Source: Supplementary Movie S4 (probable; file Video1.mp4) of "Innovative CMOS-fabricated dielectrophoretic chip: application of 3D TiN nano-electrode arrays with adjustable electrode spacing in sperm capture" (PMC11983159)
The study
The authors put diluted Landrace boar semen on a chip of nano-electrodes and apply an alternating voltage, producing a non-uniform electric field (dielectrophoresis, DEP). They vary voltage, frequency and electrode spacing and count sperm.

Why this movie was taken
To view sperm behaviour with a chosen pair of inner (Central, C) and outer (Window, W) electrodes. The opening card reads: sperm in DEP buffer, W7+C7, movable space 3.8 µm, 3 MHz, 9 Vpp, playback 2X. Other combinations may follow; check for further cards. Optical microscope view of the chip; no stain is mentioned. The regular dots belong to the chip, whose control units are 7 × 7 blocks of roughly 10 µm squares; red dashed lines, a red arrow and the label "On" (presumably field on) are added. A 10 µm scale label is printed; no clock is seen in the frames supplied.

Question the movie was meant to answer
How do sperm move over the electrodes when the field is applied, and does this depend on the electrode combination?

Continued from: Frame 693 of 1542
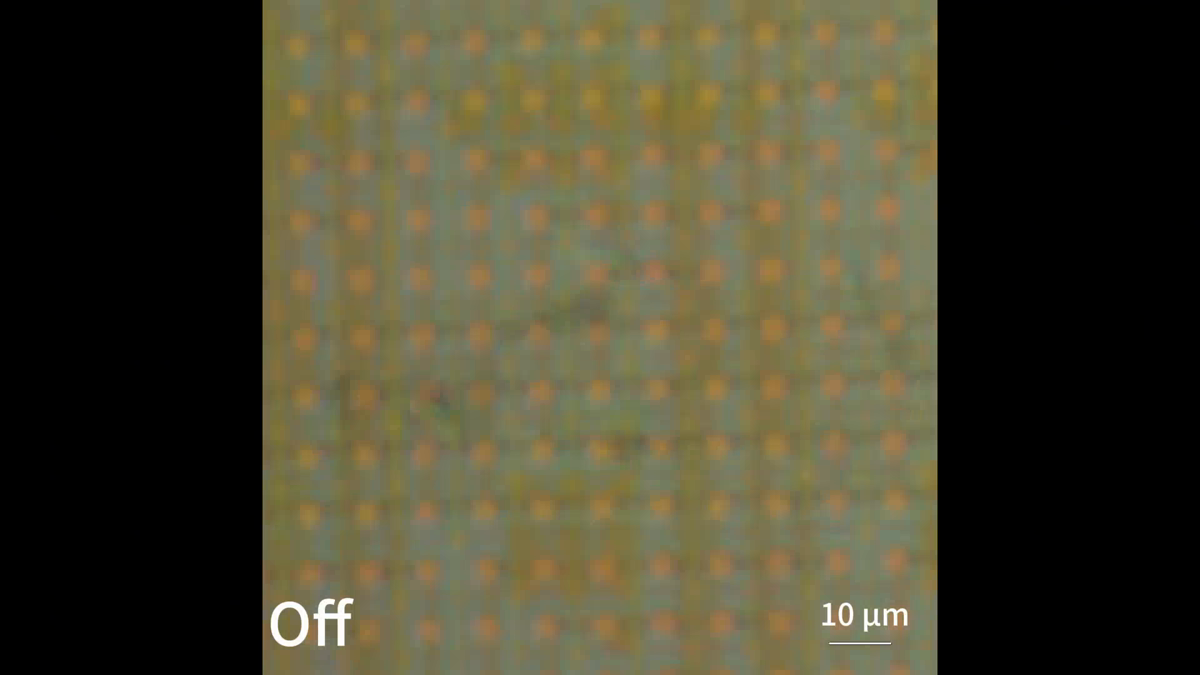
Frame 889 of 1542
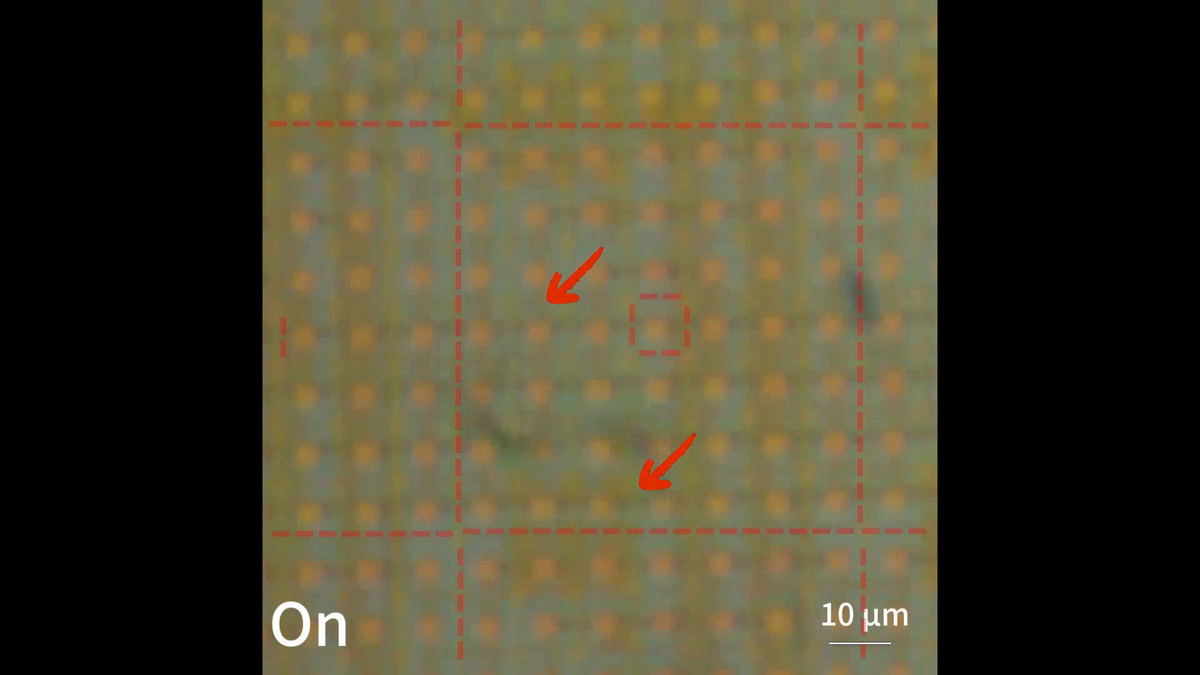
In the widest gap so far, the arrowed sperm roams over a larger area but stays inside the unit. It was already circling just below and beside the central electrode in the last field-off views, so its position was not created by the field. Once the field is on it can be followed almost frame by frame, alternately faint and sharp (8-9 µm), over about 30 by 24 µm. It goes out to the side, back under the central electrode and down to the outer outline, where it turns back instead of sticking. Flagellar thrust is probably driving it; weak restraint at the edge is possible.

A second sperm comes in from outside and crosses the side of the outer outline with the field on. The authors then mark it with a second arrow, and it lingers beside the central electrode. The outline therefore does not keep cells out. An unarrowed, 9-10 µm body has also arrived from outside and now lies along the outer outline on the far side; DEP could be aligning it, or it could simply be crossing.

The inner outline has shrunk to one dot, as predicted. The soft streak and its neighbour only creep, with the field off or on, so both may be weak or dead cells above the focal plane, or drifting debris.

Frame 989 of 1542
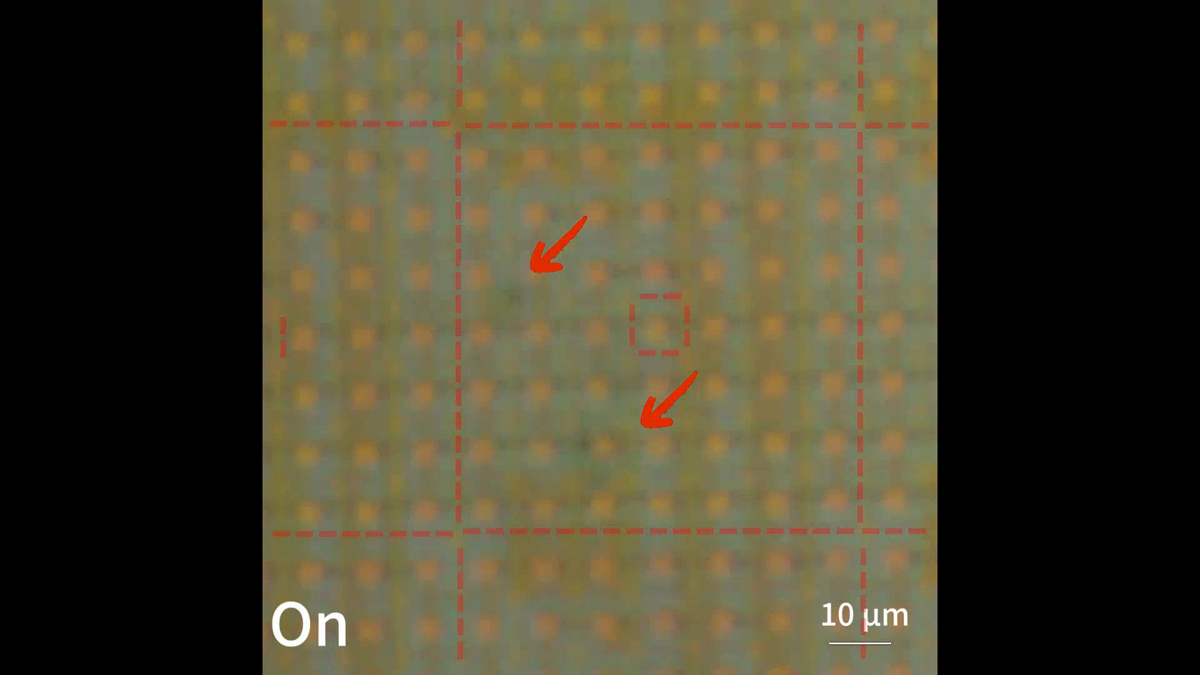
The two arrowed sperm stay inside the wide gap but are not pinned, while a third crosses the unit. The first turns and shifts beneath the central electrode, over roughly 20 µm, as a thin streak or faint spot. The second lingers beside that electrode, passes close to or behind a broad blur, and is seen again as a small sharp body about 15 µm higher. The blur hides it for a while, so its identity is less certain.

That broad dark patch, about 15 µm across, is not one of the arrowed sperm. It forms where the two creeping soft bodies drift together, and then spreads and fades, as weak or dead cells above the focal plane might.

The sperm that lay along the outer outline was not captured there. It leaves the edge and swims steadily inward past the central electrode, about 40 µm in under 80 frames, as a sharp head whose faint trailing line is probably midpiece and proximal tail. Neither the outer edge nor the central electrode visibly diverts it. Weak DEP might be retaining the arrowed pair, but slow circling would keep them there too, since a vigorous straight swimmer crosses the same field.

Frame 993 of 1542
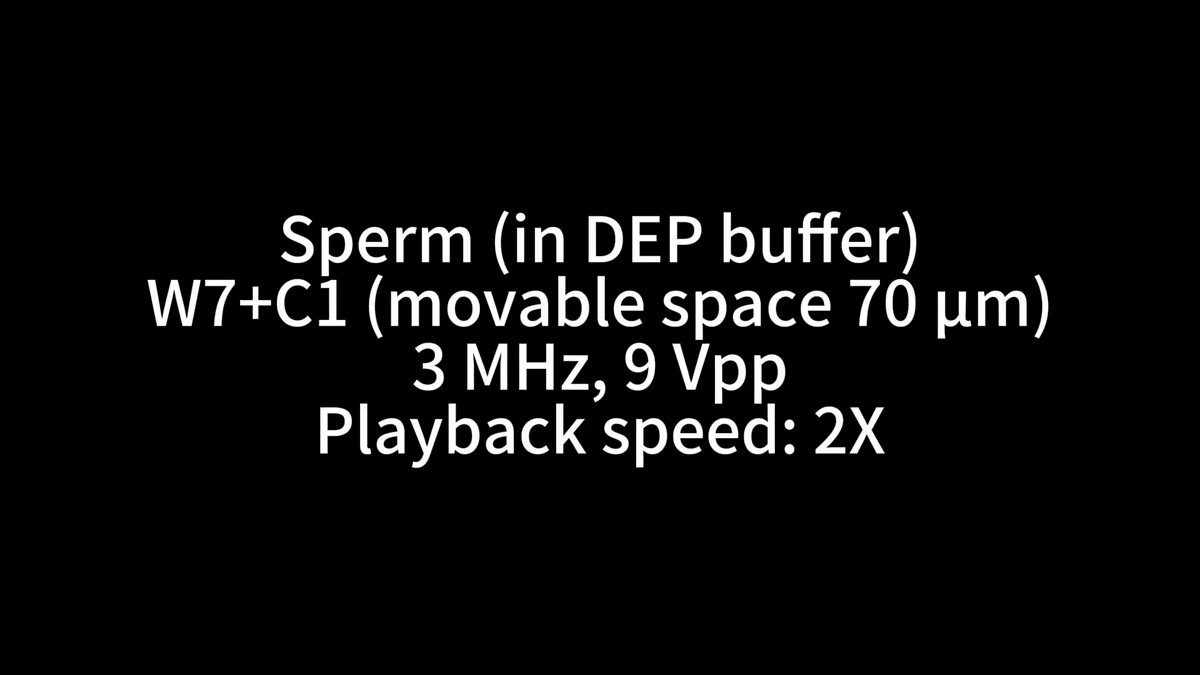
The experiment now gives sperm their largest allowance yet, replacing C3 with C1 and raising the movable space from 23.8 to 70 µm at the same 3 MHz and 9 Vpp. No cells are shown, so this is a new condition, not a response. The W7+C3 segment ended with the arrowed pair reduced to faint spots inside the outer outline, neither captured nor seen escaping.

The earlier 10 µm steps would have predicted 33.8 µm. The outer outline is about 65 µm across, so 70 µm probably describes the whole window, with little or no central electrode blocking the cells. If so, a 50 µm boar sperm could fit entirely inside and swim across the middle.

Each head should polarise as before, but my gap-cubed scaling should not be extended to this different layout. Any restraint would probably act mainly near the window edge, or close to a small central electrode if one remains active.

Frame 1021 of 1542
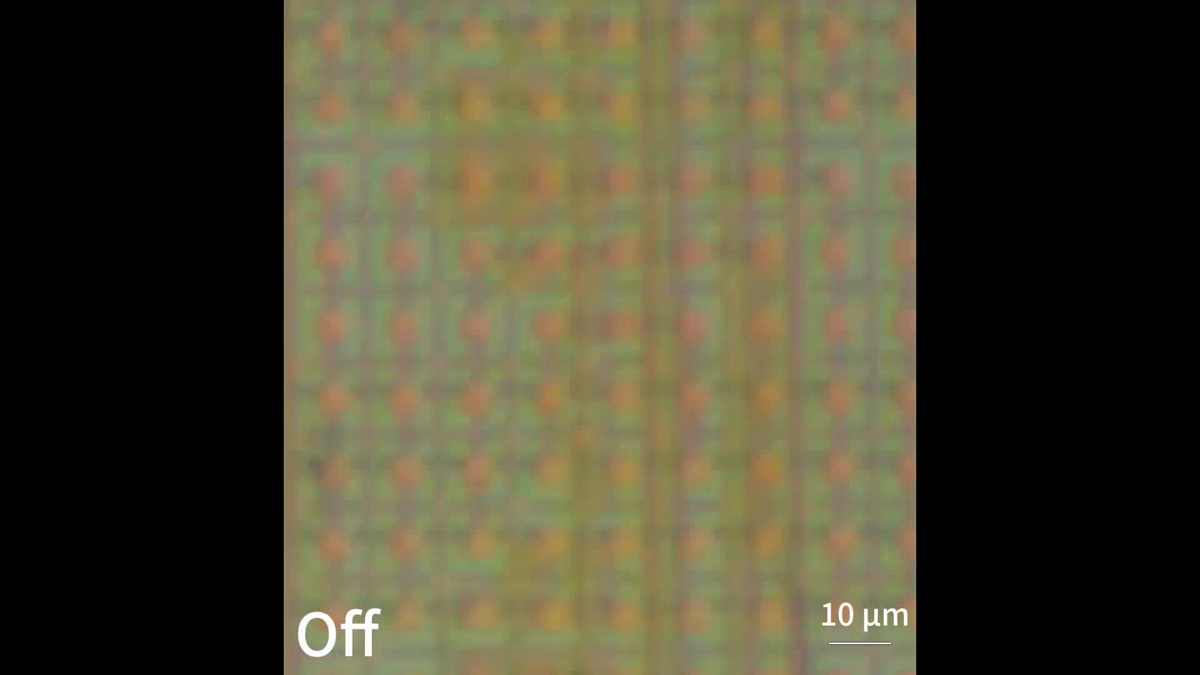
With the field off, any sperm over this 70 µm arrangement are again free of DEP, so this is the baseline for the least obstructed layout. No cell can be confidently identified. The best candidate is a dark spot about 3 µm across with a fainter shadow beside it, at the left margin next to a dot. That is small for a boar sperm head lying flat, so it would have to be a head tipped end-on or partly out of focus, and stuck debris is just as plausible. A faint mark between two dots in the upper half is no more convincing.

The chip itself looks soft here, so a thin head edge-on or a tail could easily be missed, and swimmers may be above the focal plane. One view cannot test motility. The dots sit about 11-12 µm apart by the printed bar, rather than the 9-10 µm I read earlier, so distances may not compare exactly between segments.

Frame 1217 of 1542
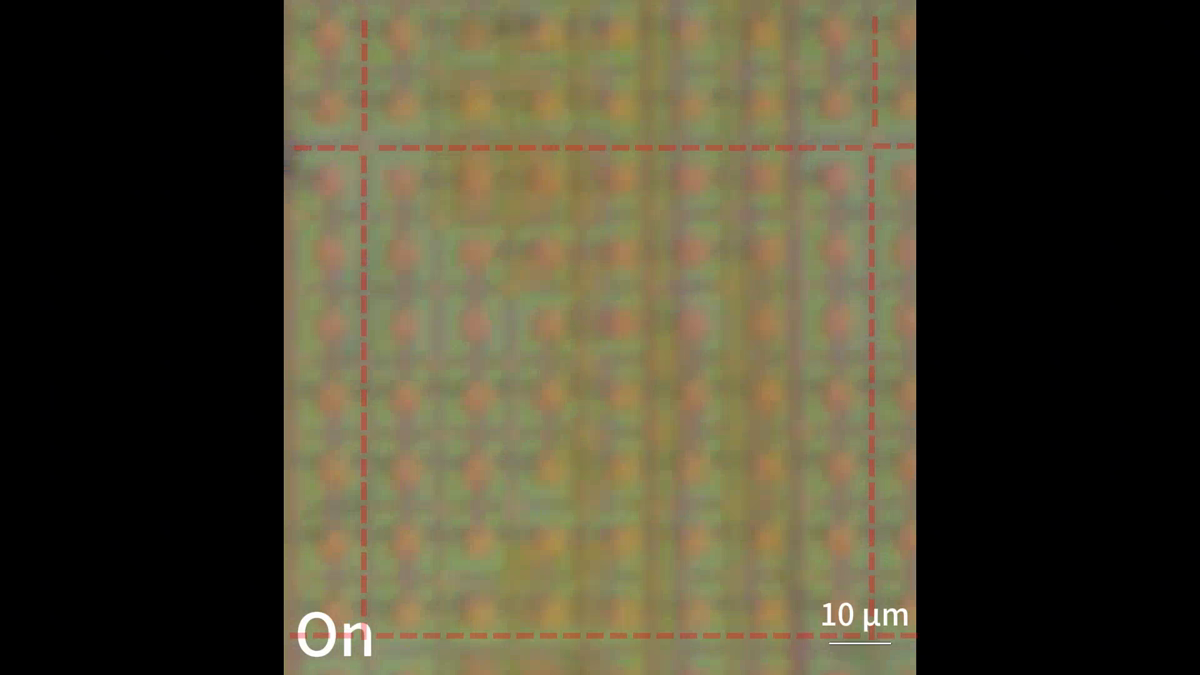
With the field on and no inner outline drawn, a sperm wanders along one side of the window without being captured there. It was already at this side with the field off, coming and going at the margin and then lying as a sharp streak just outside where the outline is later drawn. After switch-on it moves inside and back, turning at every view, over about 20 by 12 µm, and by the current frame it is a faint body at the outline again. Its range does not tighten when the field comes on. Flagellar thrust explains the turning, and weak DEP near the edge might slow its departure.

Free swimmers give the comparison. With the field off, one crosses the view in a smooth arc, about 40 µm in 24 frames. With the field on, another comes down across the upper side of the window into it, while others pass above. The outline is therefore no barrier to entry, and the middle gains no cluster of sperm, so the larger space has not visibly concentrated cells.

The outline spans about 80 µm by the printed bar but encloses the same seven units as before, so this segment is magnified without the bar being rescaled; distances here are taken from the 10 µm unit spacing.

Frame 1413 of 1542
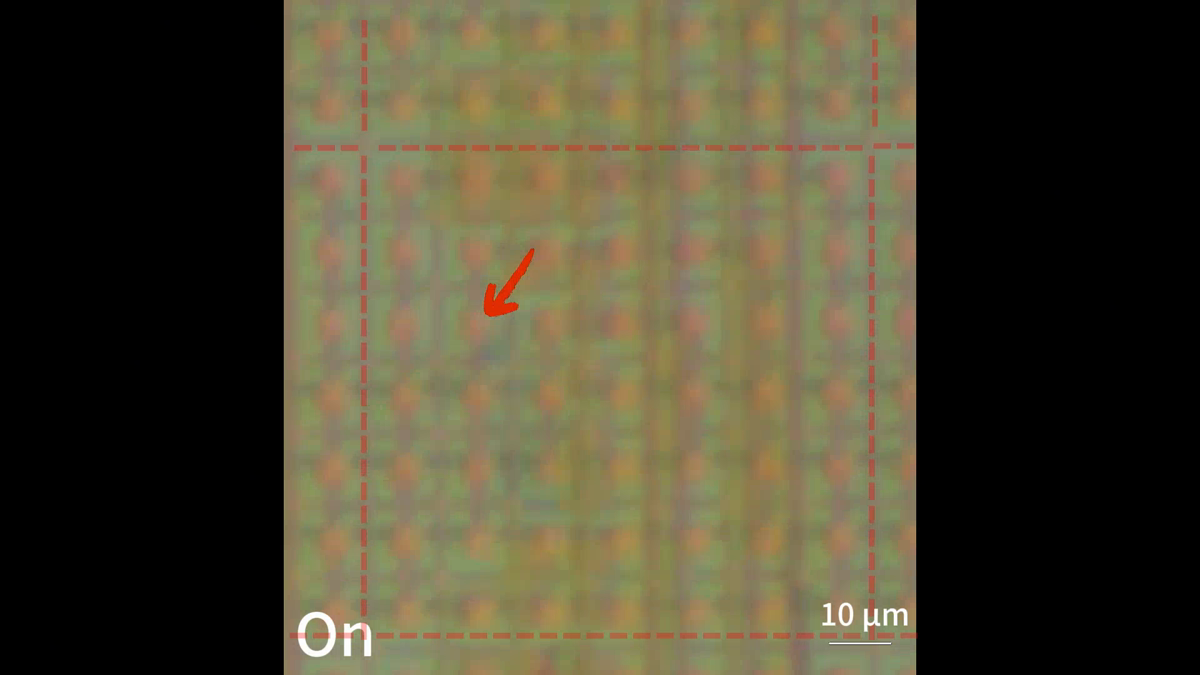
With the field still on, the sperm from the side of the window moves into its interior, neither caught at the edge nor held at one spot. It first swings up to 9 µm outside the outline and back, lies as a sharp 10-12 µm streak across it near the lower corner, then heads inward, where the authors mark it with an arrow. From there it wanders over about 21 by 17 µm, going toward the centre and back twice, alternately sharp and faint as its head rolls or changes depth. Another sperm that had entered from above comes close to it before the arrow appears, so the path is nearly continuous but the identity is not certain.

Flagellar thrust probably causes the reversals. My positive-DEP reading predicts gathering at strong-field edges, which is not seen. Repulsion from the edges could retain a cell, but other sperm argue against a strong barrier. One moves about 40 µm along the inside of the opposite edge and then passes out across it, and another works down from above and is reaching the upper outline now.

The broad faint smudge below the arrowed cell is a separate, out-of-focus body. The middle now holds a candidate sperm, but one cell is not concentration.

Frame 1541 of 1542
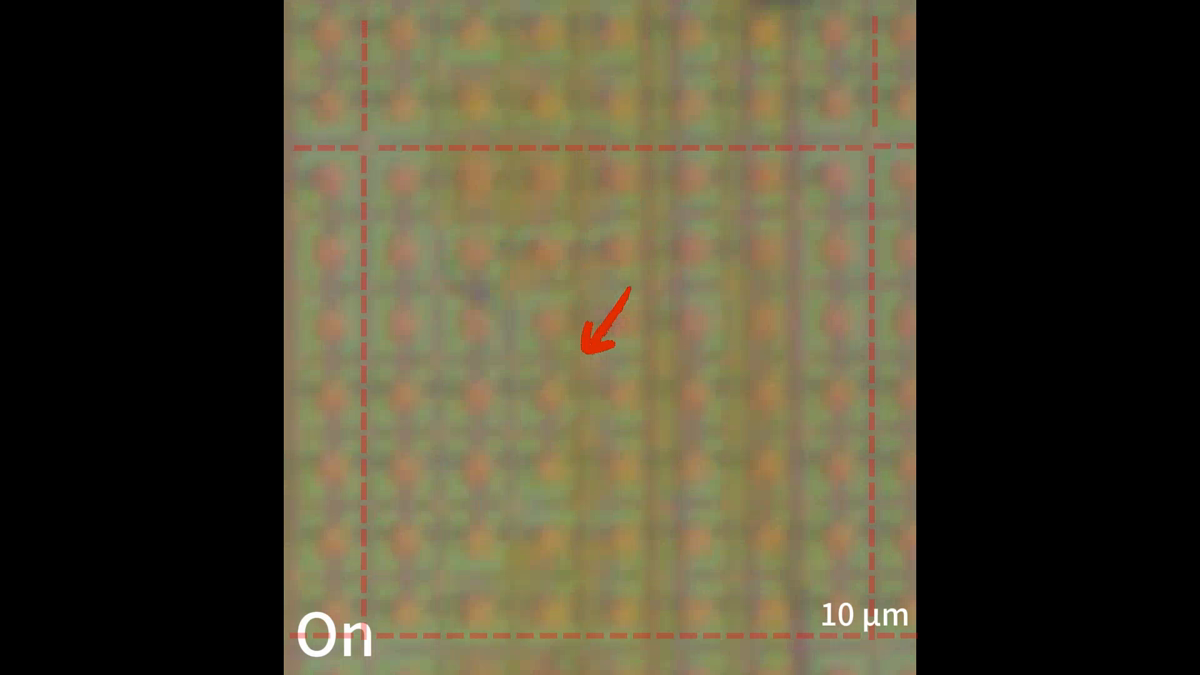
With the field still on, two sperm share the window, meet, and one of them then swims out across the outline. The second arrowed cell has just come in from above. It approaches the first until their heads nearly touch, as sharp 10 µm streaks that merge for a few frames, and they separate again. They could have exchanged identities at that moment.

One of them moves back toward the upper side, crosses the outline as a faint body, becomes sharp again just beyond it and leaves the view; its arrow stays inside and is then removed. This cell spent only about 100 frames in the window, so the 9 Vpp field did not retain it. Flagellar thrust against a weak force, or no effective force at all, would fit.

The other wanders on inside and is probably the compact spot now lying about 18 µm from the remaining arrow, since a short path of faint positions leads to it. Neither gathers at an edge or an electrode.

The movie ends with no firm capture seen at any spacing. Retention may still differ between spacings, but the cells that linger do so with short field-off records that look much the same, so DEP restraint cannot be separated from ordinary swimming.

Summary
Boar sperm in DEP buffer are moved mainly by flagellar thrust while a 3 MHz, 9 Vpp field may pull or repel their polarised heads. No clock is visible, so times are frame numbers, with playback at 2X. Movable space is 3.8 µm from frame 1, 13.8 µm from 333, 23.8 µm from 661 and 70 µm from 993; the field is labelled on from about 106, 451, 781 and 1111.

In the narrowest space, a sperm that was already wandering with the field off enters the lane and stays within about 17 by 16 µm, turning continually (142-328). At 13.8 µm, the arrowed cell follows the lane, turns the corner and reaches the outer side without entering the inner square (466-657). At 23.8 µm, one cell roams about 30 by 24 µm and a second, which came in from outside, lingers beside the central electrode (781-989). At 70 µm, one moves from the edge into the interior (1129-1413); a second enters, meets it, and swims out across the outline (1411-1519). No firm capture is seen. Faint trailing lines, probably midpiece and proximal tail, appear at times (640, 949, 1267), but no beat is resolved.

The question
The movie answers partly. With the field on, sperm keep moving, turning and changing depth, rather than becoming pinned. The arrowed cells' range tends to grow with spacing: about 17 µm in the narrowest lane, along the lane at 13.8 µm, and 20-30 µm in the two wider spaces. This fits restraint set by spacing.

Three things weaken it. The arrowed cells were already lingering near the same places before switch-on (61-94, 427-448, 757-778, 1078-1105), and in the first segment the range over 34 frames is about 12 by 14 µm off and 12 by 11 µm on. Unarrowed sperm cross outlines with the field on at every spacing (295-325, 565-583, 889-967, 1189, 1285). The authors chose which cells to follow, with one or two per condition. An effect of electrode combination is therefore suggested, not demonstrated.

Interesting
1. Two behaviours coexist. Arrowed cells shift 5-6 µm every three frames yet stay local, whereas straight swimmers cover about 40 µm in 24 frames with the field off (1072-1096) and 55 µm in 30 frames with it on (295-325). Tight circling near the surface would explain lingering without DEP. Moderately sure of the contrast, unsure of the cause. Tracking the same cells through repeated on-off cycles would separate trapping from circling.

2. The turning is probably flagellar rather than field torque. In a companion movie of sperm labelled dead at W7+C1, 3 MHz and 9 Vpp, the arrowed body makes steps of only about 0.5 µm every two frames and creeps about 15 µm in some 150 frames, with none of the constant turning seen here. That slow body may be held weakly by the field or merely adherent; no matched field-off record of it was followed. Moderately sure. Immobilised live sperm at several frequencies would show the direction and size of the force.

3. Earlier work by the same group reported about 39% capture at these settings, counting sperm that moved closer to the electrodes as affected [PMC11473421]. By that looser criterion the lingering cells here might count as captured, although none stops and one escapes (1507-1519). Low confidence. Scoring residence time against a field-off control would test whether such counts exceed chance.

